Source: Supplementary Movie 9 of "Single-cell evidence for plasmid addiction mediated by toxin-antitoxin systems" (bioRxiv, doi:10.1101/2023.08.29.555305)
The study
The authors remove a mini-F plasmid from living Escherichia coli by cutting it with the I-SceI enzyme, made when arabinose is added. They film single cells to test what toxin-antitoxin systems carried on the plasmid, expressed from their native loci, do when the plasmid is lost.

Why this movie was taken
It is one of a set of films, each with a different toxin-antitoxin system on the curable plasmid. Here, as the label shows, it is phd-doc from phage P1, whose toxin Doc phosphorylates translation elongation factor Tu. FN053 cells (MG1655 background) in a microfluidic chip are perfused from time 0 with MOPS medium containing 0.4% arabinose and chloramphenicol. Single panel: phase contrast (grey), SopB-mNeongreen (green; foci mark the plasmid) and HU-mCherry (red; chromosome). The strain also carries an SOS reporter, sulA-bfp (fire colours in the paper's figure); whether it is displayed here is unsure. One image every 15 min; printed clock 0 to 16 h. Scale bar length not stated.

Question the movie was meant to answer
How do growth, division and appearance of cells compare before and after loss of a plasmid carrying phd-doc?

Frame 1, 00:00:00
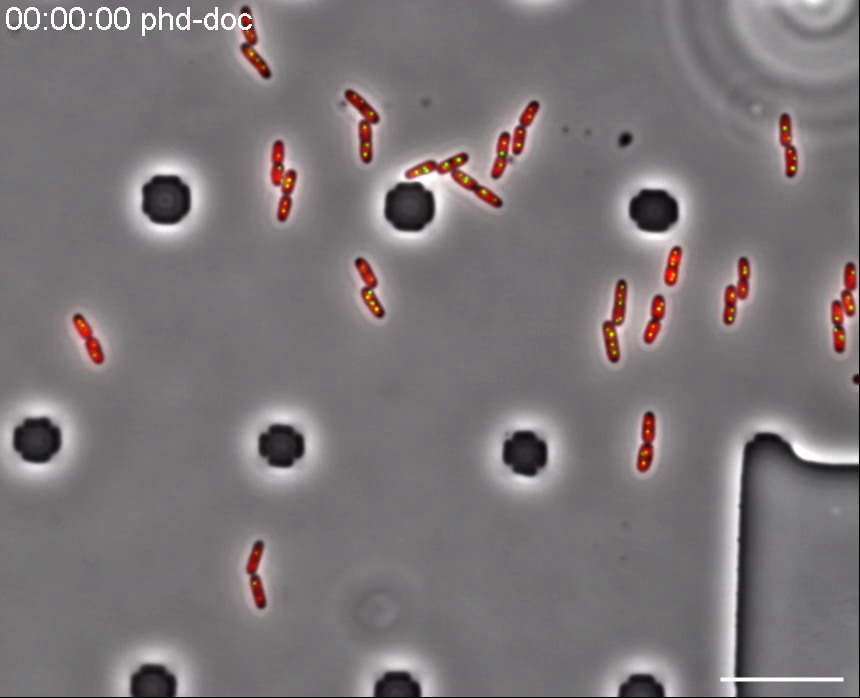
In this strain, each E. coli cell carries mini-F, a low-copy plasmid kept by active partition. SopB binds the plasmid's centromere and gathers into a cluster, and the SopA ATPase, working over the nucleoid, spaces these clusters so that both daughters inherit copies. phd-doc adds a second layer. While the plasmid is present, the operon keeps making the antitoxin Phd, which binds and neutralises Doc. Other work shows that Phd is degraded by ClpXP, whereas Doc is more stable. Doc phosphorylates EF-Tu so that it no longer delivers aminoacyl-tRNA, which stalls translation. Arabinose now induces I-SceI to cut the plasmid; once it is lost Phd cannot be replenished, and the test is whether the remaining Doc slows growth. The cells presumably carry chloramphenicol resistance on another element, so the drug itself should not arrest them.

At time 0 the population looks healthy and plasmid-bearing. Most cells hold one to about four SopB foci spread along the long axis over the nucleoid, as partition predicts, though foci are faint in a few. Short rods lie in end-to-end pairs or groups of four, some constricted at midcell, so they have probably divided recently. HU-mCherry fills most of each cell, often in two lobes, consistent with segregating chromosomes. No cell is filamentous.

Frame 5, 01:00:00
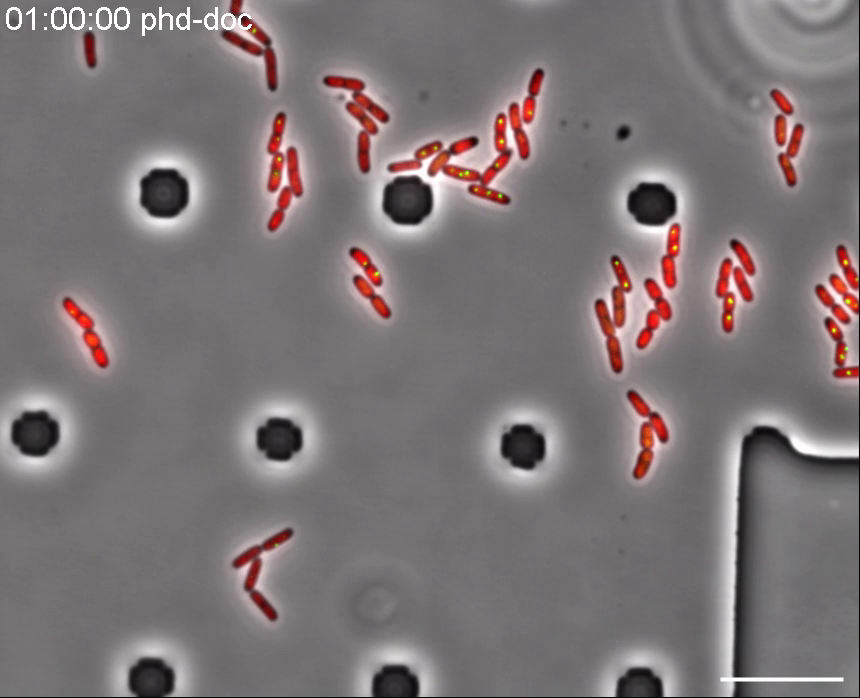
I-SceI is now clearing the plasmid from much of the population. Through 30 min most cells still hold SopB foci; by 45 min some have none, and by 1 h focus-free cells are common. In the group nearest the chamber wall, two of the four cells keep foci at 45 min and none does at 1 h, with no division in between, so the plasmid was destroyed rather than diluted or missegregated. RecBCD probably degrades the cut DNA, stripping SopB of its centromere. Several cleared cells take on an even SopB signal, as expected if the protein disperses, and neighbours keep bright foci, which argues against bleaching. Relatives clear at different times, probably because I-SceI levels and copy number vary.

Growth continues, with most pairs becoming groups of four normal-length rods. This is too soon to judge Doc: Phd made before loss probably still neutralises it, and cells lacking foci have had only minutes without the operon.

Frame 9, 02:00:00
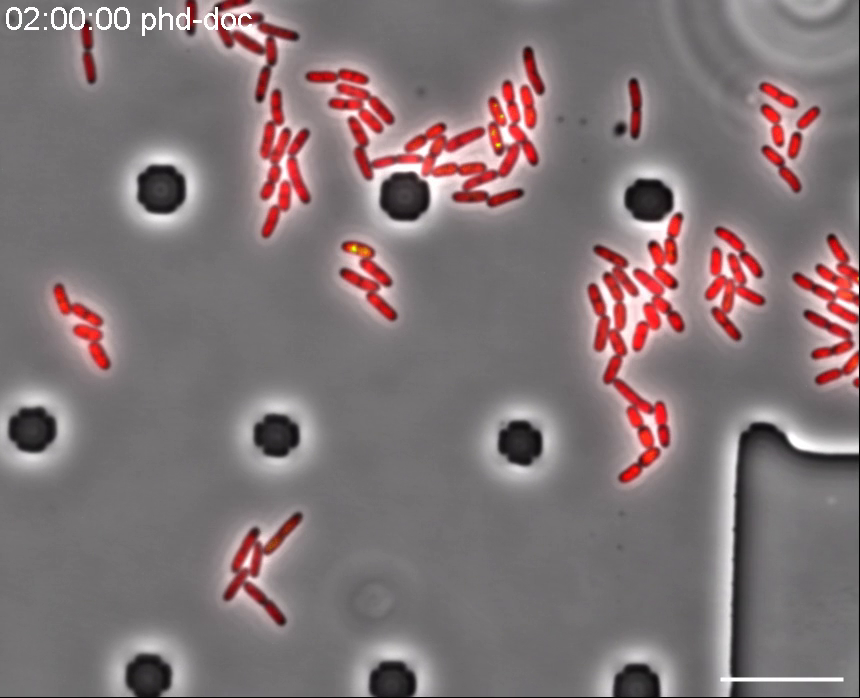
Plasmid clearance is now nearly complete, and the cured cells keep growing. At 1 h 15 min one cell in the cluster below the right pillar still carries several SopB foci. By 1 h 30 min it has divided and neither daughter has any, which fits cutting of all copies better than missegregation to one sister. By 2 h only a few cells keep SopB foci, probably through low I-SceI activity or higher copy number. The even SopB signal left in cured neighbours fades over the same hour, as expected if *sopB* left with the plasmid and the protein is diluted or degraded.

No Doc arrest is visible. Total cell area grows about 1.8-fold in this hour, the same pace as cells losing an empty plasmid in the study's control movie, and an isolated four-cell group above the right cluster becomes about eight normal rods. Residual Phd probably still holds Doc in check. In the most isolated lower group, one cell with lingering SopB signal has lengthened without dividing; a delay from plasmid breakage inducing SOS is possible, but one cell cannot establish that.

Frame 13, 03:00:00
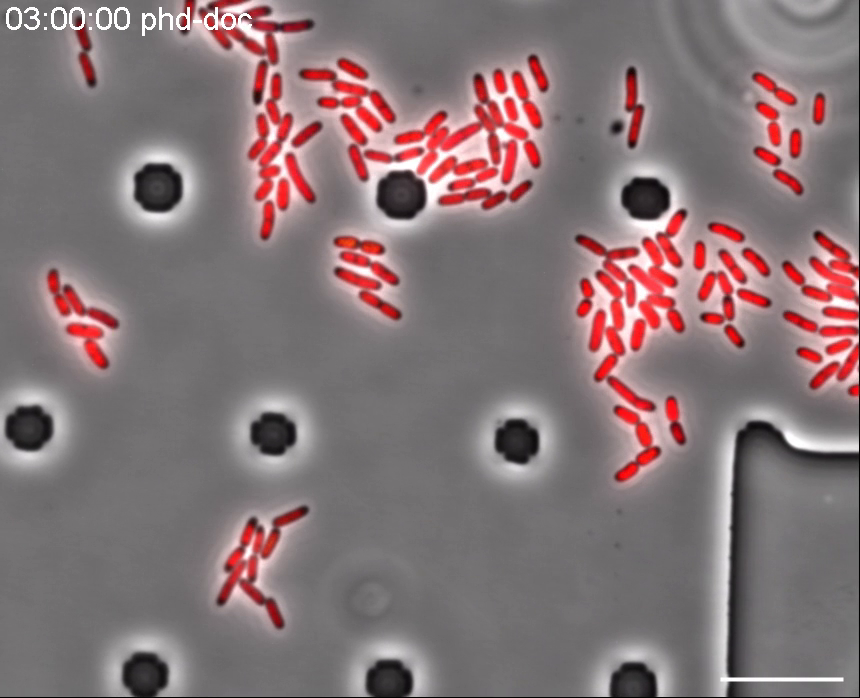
Growth is now slowing across the cured population, the first sign compatible with Doc escaping Phd. Total cell area rises only about 1.3-fold this hour, after 1.8-fold in the last. In the study's control movie, cells cured of an empty plasmid keep their pace and grow about 1.75-fold over the same hour. The slowdown therefore follows the plasmid's cargo, presumably phd-doc, rather than curing or chloramphenicol, if both films used the same medium.

Lineages differ. The eight-cell group stays at eight and grows by under a fifth, whereas the isolated pair above the right pillar still lengthens by nearly half. Several groups add cells faster than mass, so division is partly splitting existing length: the lower group goes from six or seven cells to nine.

The late-cured cell below the central pillar loses its last distinct SopB focus by about 2 h 15 min, keeps a diffuse signal and then divides; its group goes from four cells to seven. Late loss with continued division suggests that arrest follows plasmid loss after a delay, probably while leftover Phd is depleted and freed Doc begins inactivating EF-Tu.

The elongated cell in the lower group has divided, so any SOS delay there was brief. Cells stay short and intact, with no sign of lysis.

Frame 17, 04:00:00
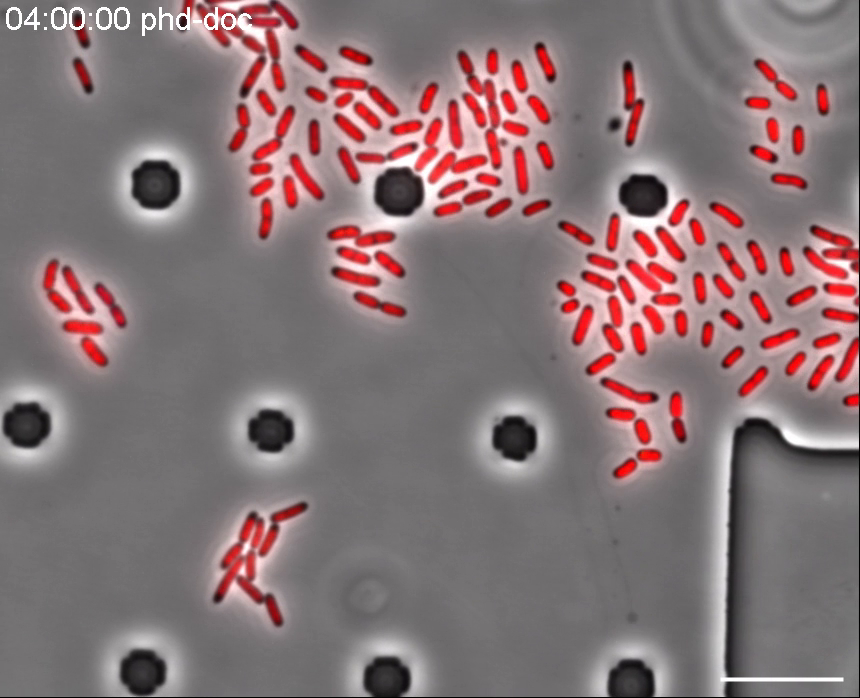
Growth has now essentially stopped. Total cell area rises only about 7% this hour, nearly all of it before 3 h 30 min, while cells cured of an empty plasmid in the control movie grow almost 1.8-fold. This is expected if Doc is increasingly free of Phd; Doc phosphorylates EF-Tu so that it binds aminoacyl-tRNA poorly, and protein synthesis stalls [PMC5851678]. The eight-cell group holds its length, and the isolated pair and lower group gain a tenth or less. The crowded clusters spread outward mainly because existing cells separate and shift.

Division outlasts growth. The left-hand group goes from six cells to eight while gaining only about a tenth in area, so cells already committed to septation probably finish on components made earlier. In the late-cured group, which stays at seven, one upper cell still lengthens, fitting a later arrest where *phd* was lost later.

Arrested cells stay short and unlysed, many with HU-mCherry drawn away from the poles. Nucleoids contract within minutes when chloramphenicol halts translation [PMC4488752], so this fits a translation block. One short cell in the chain nearest the chamber wall gains a small SopB spot by 4 h, long after curing.

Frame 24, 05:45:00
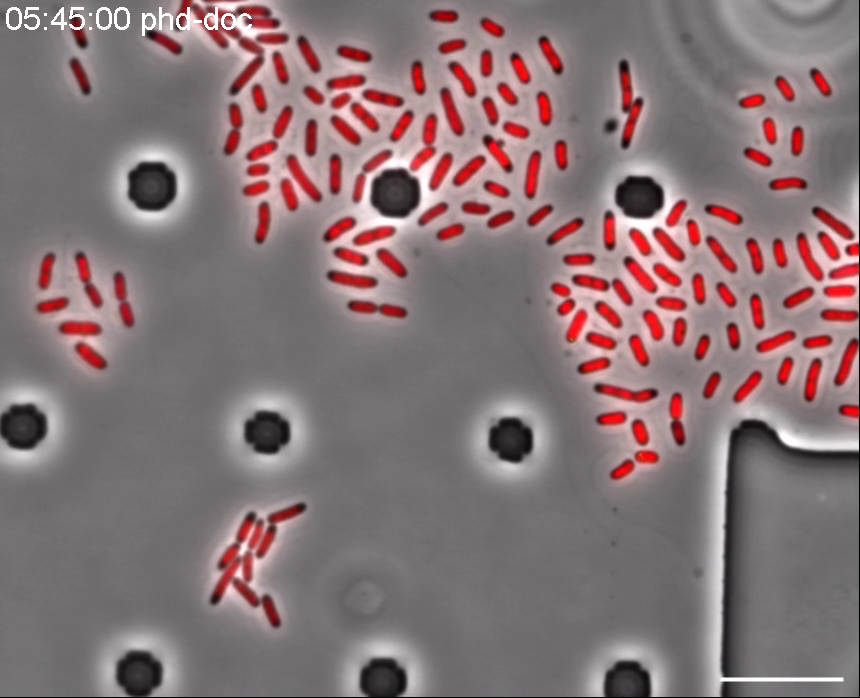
The arrest is now sustained. Over 1 h 45 min, about one and a half generations at the population's early pace, total cell area does not rise at all, while cells in the empty-plasmid control movie keep multiplying through the same hours. The late-cured group stays at seven, and its upper cells have stopped lengthening noticeably, so these stragglers have joined the arrest. The left-hand group keeps eight cells and mainly completes their separation. This fits Doc keeping EF-Tu phosphorylated with no new Phd to counter it.

Crowded clusters loosen chiefly because existing cells slide apart. The eight-cell group falls to seven; the missing cell was probably carried off by flow, as no lysed remnant remains. Rods keep dark outlines, consistent with stasis, though this cannot establish viability. HU-mCherry is already about a fifth dimmer than at 3 h.

One arrested cell near the right cluster's edge develops a tiny polar SopB spot by 5 h, and the chain cell near the chamber wall keeps its own; both could be protein aggregates rather than surviving plasmid. From about 4 h 45 min a small grey round body lies just beyond the spotted pole, and another appears beside the late-cured group by 5 h 45 min, possibly material budded from the envelope.

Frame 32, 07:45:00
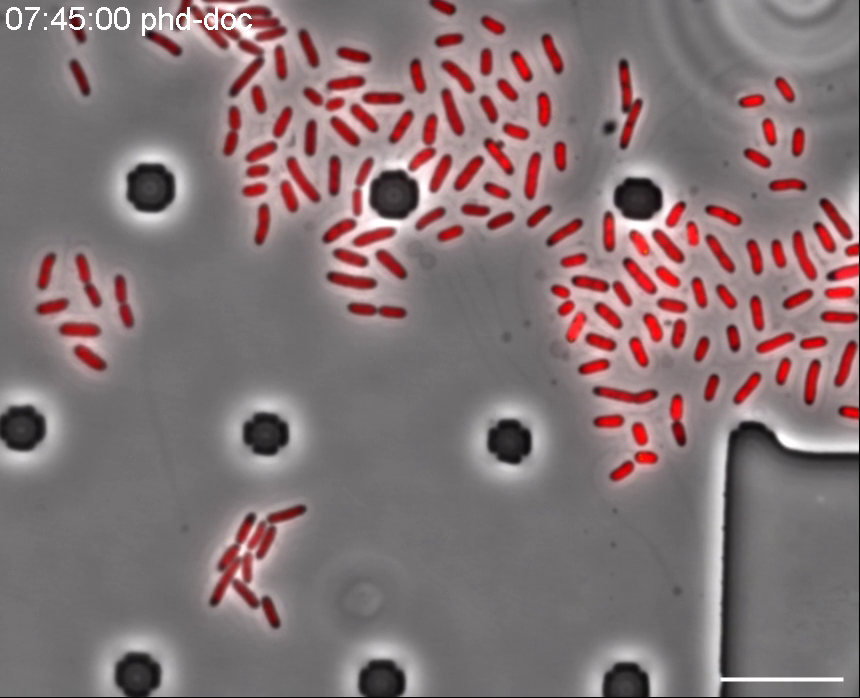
The arrest holds, but envelope damage now appears. Pale, smooth round bodies swell beside arrested cells: one at the edge of the late-cured group becomes a distinct disc by 6 h, and one beside the cell with the polar SopB spot becomes a disc by about 7 h 15 min and is wider than a cell by 7 h 45 min. They carry no visible HU-mCherry, so they probably are membrane blebs or shed vesicles, although their attachment is not resolved. Similar bodies form in the study's tacAT movie, and the study reports bleb-like protrusions after phd-doc loss, so a weakened envelope is not unique to Doc.

A few cells also fail. The polar-spot cell turns pale in phase contrast by 6 h 30 min while HU-mCherry still fills its outline, and a cell just below the right pillar gains a SopB spot at 6 h 15 min as it pales. They have probably leaked cytoplasm; dark neighbours argue against focus drift. The chain cell near the chamber wall keeps its spot yet stays dark, so a spot does not by itself mark a dying cell.

Elsewhere the late-cured, left-hand and lower groups neither elongate nor divide, and the eight-cell group is down to six without visible debris. No lineage resumes growth.

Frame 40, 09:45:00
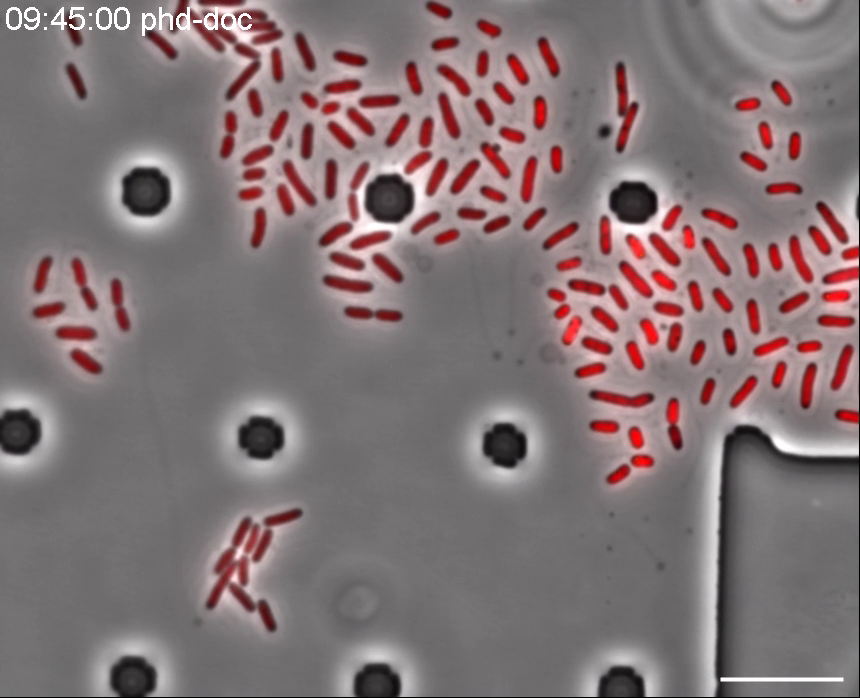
The arrest persists for another two hours with no escape: the six-cell group, the left-hand group and the late-cured group keep their cell numbers and lengths, and almost every cell stays in place. No cell has visibly restored enough translation to grow, as expected if Doc keeps EF-Tu inactive in cells that cannot remake Phd.

HU-mCherry keeps dimming in intact cells, by about a sixth over this interval and more strongly in the upper cluster and left-hand group. Growing cells in the empty-plasmid control movie do not dim, so repeated imaging probably bleaches a pool that blocked translation cannot replace; slow protein loss is also possible, and dimming alone does not show chromosome degradation.

The pale cells below the right pillar do not recover their density, and one neighbour probably joins them by about 8 h 45 min. The bleb-like disc beside the polar-spot cell enlarges further, while the one by the late-cured group persists. All three SopB spots fade without renewed growth; the one just below the pillar lasts best. This still favours aggregated SopB over surviving plasmid. Envelope failure stays confined to a minority.

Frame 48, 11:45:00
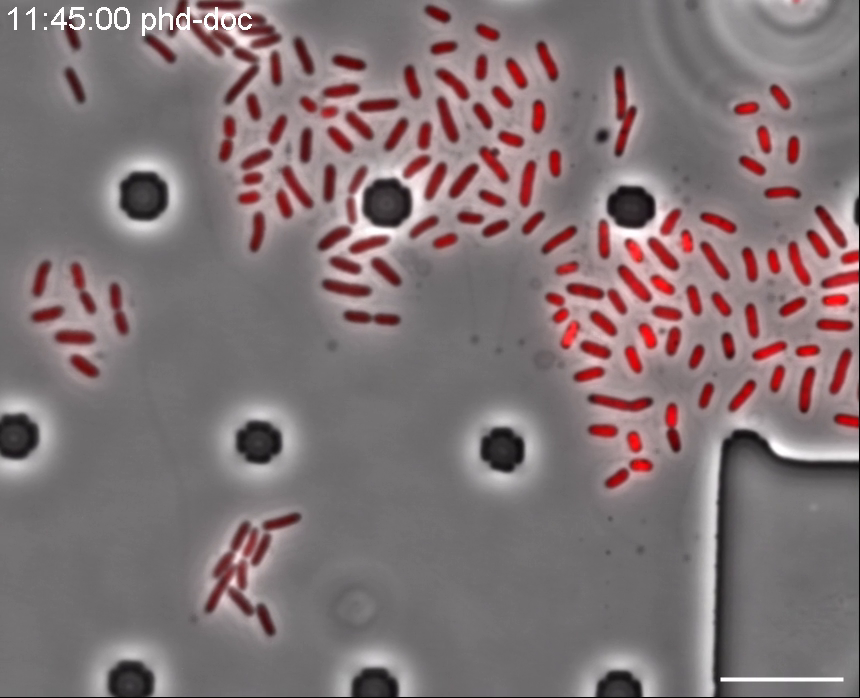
The arrest is unchanged: cured cells have now gone roughly eight hours without net growth. The six-cell group still has six, the late-cured group seven and the left-hand group eight, and none elongates. Even the end-to-end pairs do not elongate or split further. Any division or growth factors still present are evidently not enough to restart the cycle, as expected if EF-Tu stays phosphorylated and translation remains blocked. Over the same period the empty-plasmid control cells stay packed across their whole field.

Envelope failure spreads slowly. The pale cells below the right pillar stay pale, a cell at the right cluster's left edge loses more density, and a short cell inside the upper cluster turns pale by 11 h 45 min, so failure is not restricted to one neighbourhood. These cells keep a strong HU-mCherry signal despite their lost density, probably because HU is retained on chromosomal DNA while other contents leak, although the paler phase background also makes the signal look stronger. The bleb-like discs remain beside their cells. Most cells stay dark, with HU-mCherry slightly dimmer; whether they could recover remains untested.

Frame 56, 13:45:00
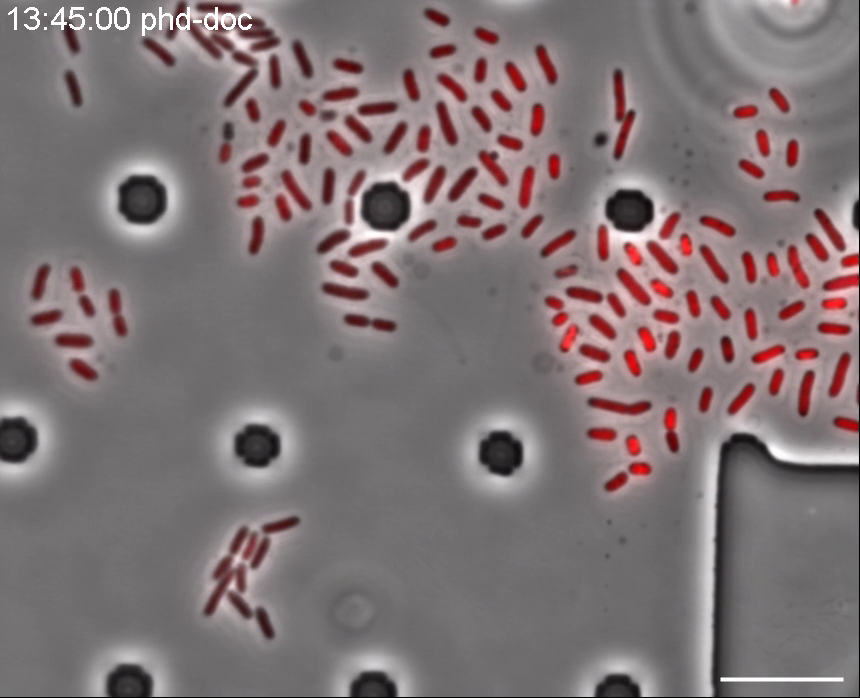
A few arrested cells now go beyond leakiness and lose their contents, while the population stays blocked. At the upper cluster's left edge, one of an end-to-end pair loses its HU-mCherry between 12 h and 12 h 30 min and persists as a grey ghost; its partner has paled. The short cell inside the same cluster that had just turned pale empties in the same half hour, its HU-mCherry first turning patchy. The abruptness, next to neighbours that keep their signal, rules out bleaching. HU has probably escaped through a ruptured envelope, perhaps as the chromosome was degraded or released.

The slower route also claims more cells. A short cell in the cluster below the right pillar pales by 12 h 45 min, another in the chain near the chamber wall by 13 h 45 min, and the left-edge cell fades while its HU-mCherry turns patchy. Prolonged loss of protein synthesis may prevent envelope repair; with the earlier blebs, this suggests the envelope is a common weak point, though the movie does not show why.

The six-cell, late-cured and left-hand groups remain at six, seven and eight cells without elongating, so growth has not resumed.

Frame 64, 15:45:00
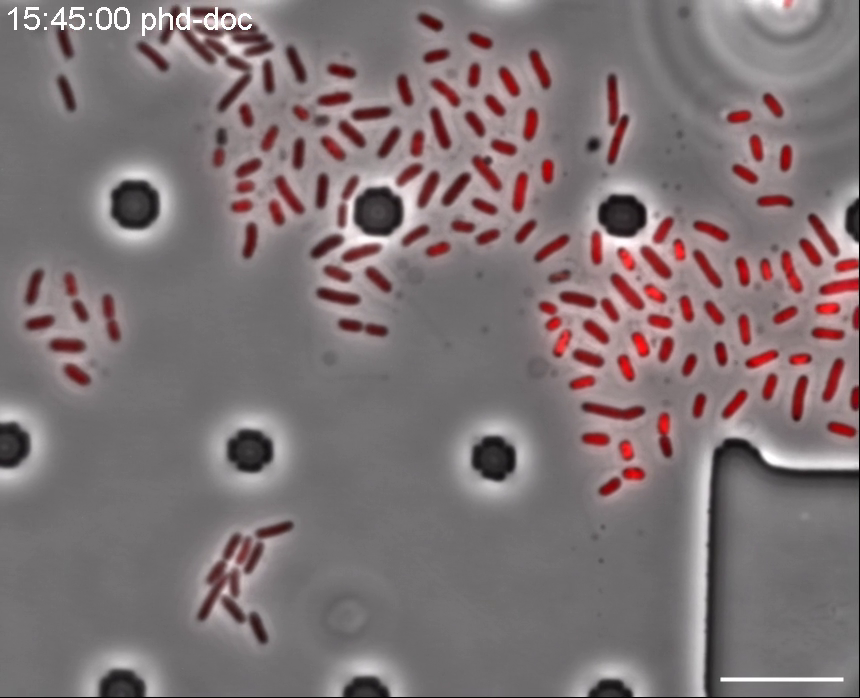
The arrest lasts to the end of this stretch: more than 12 hours after growth first faltered, no cured lineage has resumed growth. The six-cell, late-cured and left-hand groups still have six, seven and eight cells. Cells are if anything slightly shorter, by roughly a tenth since 7 h on average, partly because fading outlines shrink the measure; slow water or content loss is possible. No SopB foci reappear as regrowing plasmid-bearing cells would show, and the cells do not filament, unlike many in the study's ccdAB movie. No *sulA* reporter signal is visible, but a translation block would also silence a protein reporter, so this does not exclude DNA damage. This fits unopposed Doc keeping EF-Tu phosphorylated.

The failing cell at the right cluster's left edge continues to decline: its patchy HU-mCherry shrinks to a faint remnant in a grey outline. This slow loss, unlike the abrupt emptying in the upper cluster, suggests gradual leakage or nucleoid breakdown. One cell of the left-hand group has also paled. The pale cells near the pillar keep a strong HU-mCherry signal, so density loss need not empty the cell quickly. Most neighbours remain dark and intact; whether they could revive if Phd were restored is untested.

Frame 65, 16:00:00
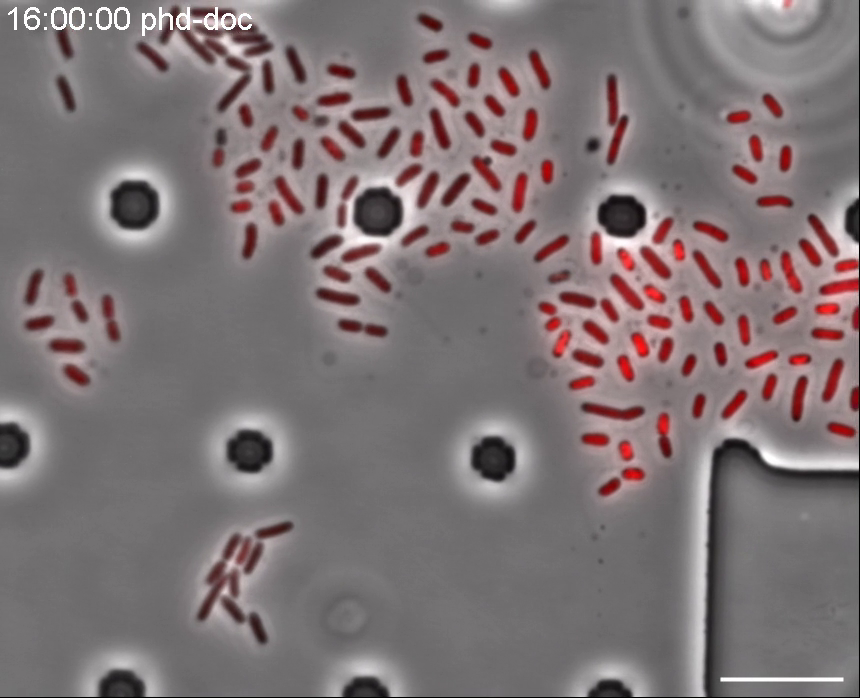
The arrest is unchanged over these last 15 minutes: no cured cell visibly elongates, divides or regains SopB foci, and the six-cell, left-hand and late-cured groups keep their six, eight and seven cells. The failing cell at the right cluster's left edge remains a grey outline with only a trace of HU-mCherry, the bleb-like discs are still present, and no further cell clearly joins the pale minority.

Taken together, cells grew and divided normally while they carried the plasmid and for roughly an hour or two after losing it, then slowed between 2 and 3 h, stopped by about 3 h 30 min to 4 h as short rods and stayed stopped for about 12 hours. That delay fits leftover Phd being degraded before Doc can disable EF-Tu. Cells cured of an empty plasmid in the study's control movie instead filled their field, so the arrest depends on the phd-doc plasmid and not on curing or, if the medium was the same, on chloramphenicol. Most cells still look dark and intact, so the main outcome here is lasting stasis, with blebbing beside a few cells and late envelope failure in a minority. The cells' viability, which needs a recovery test, is not settled by this movie.

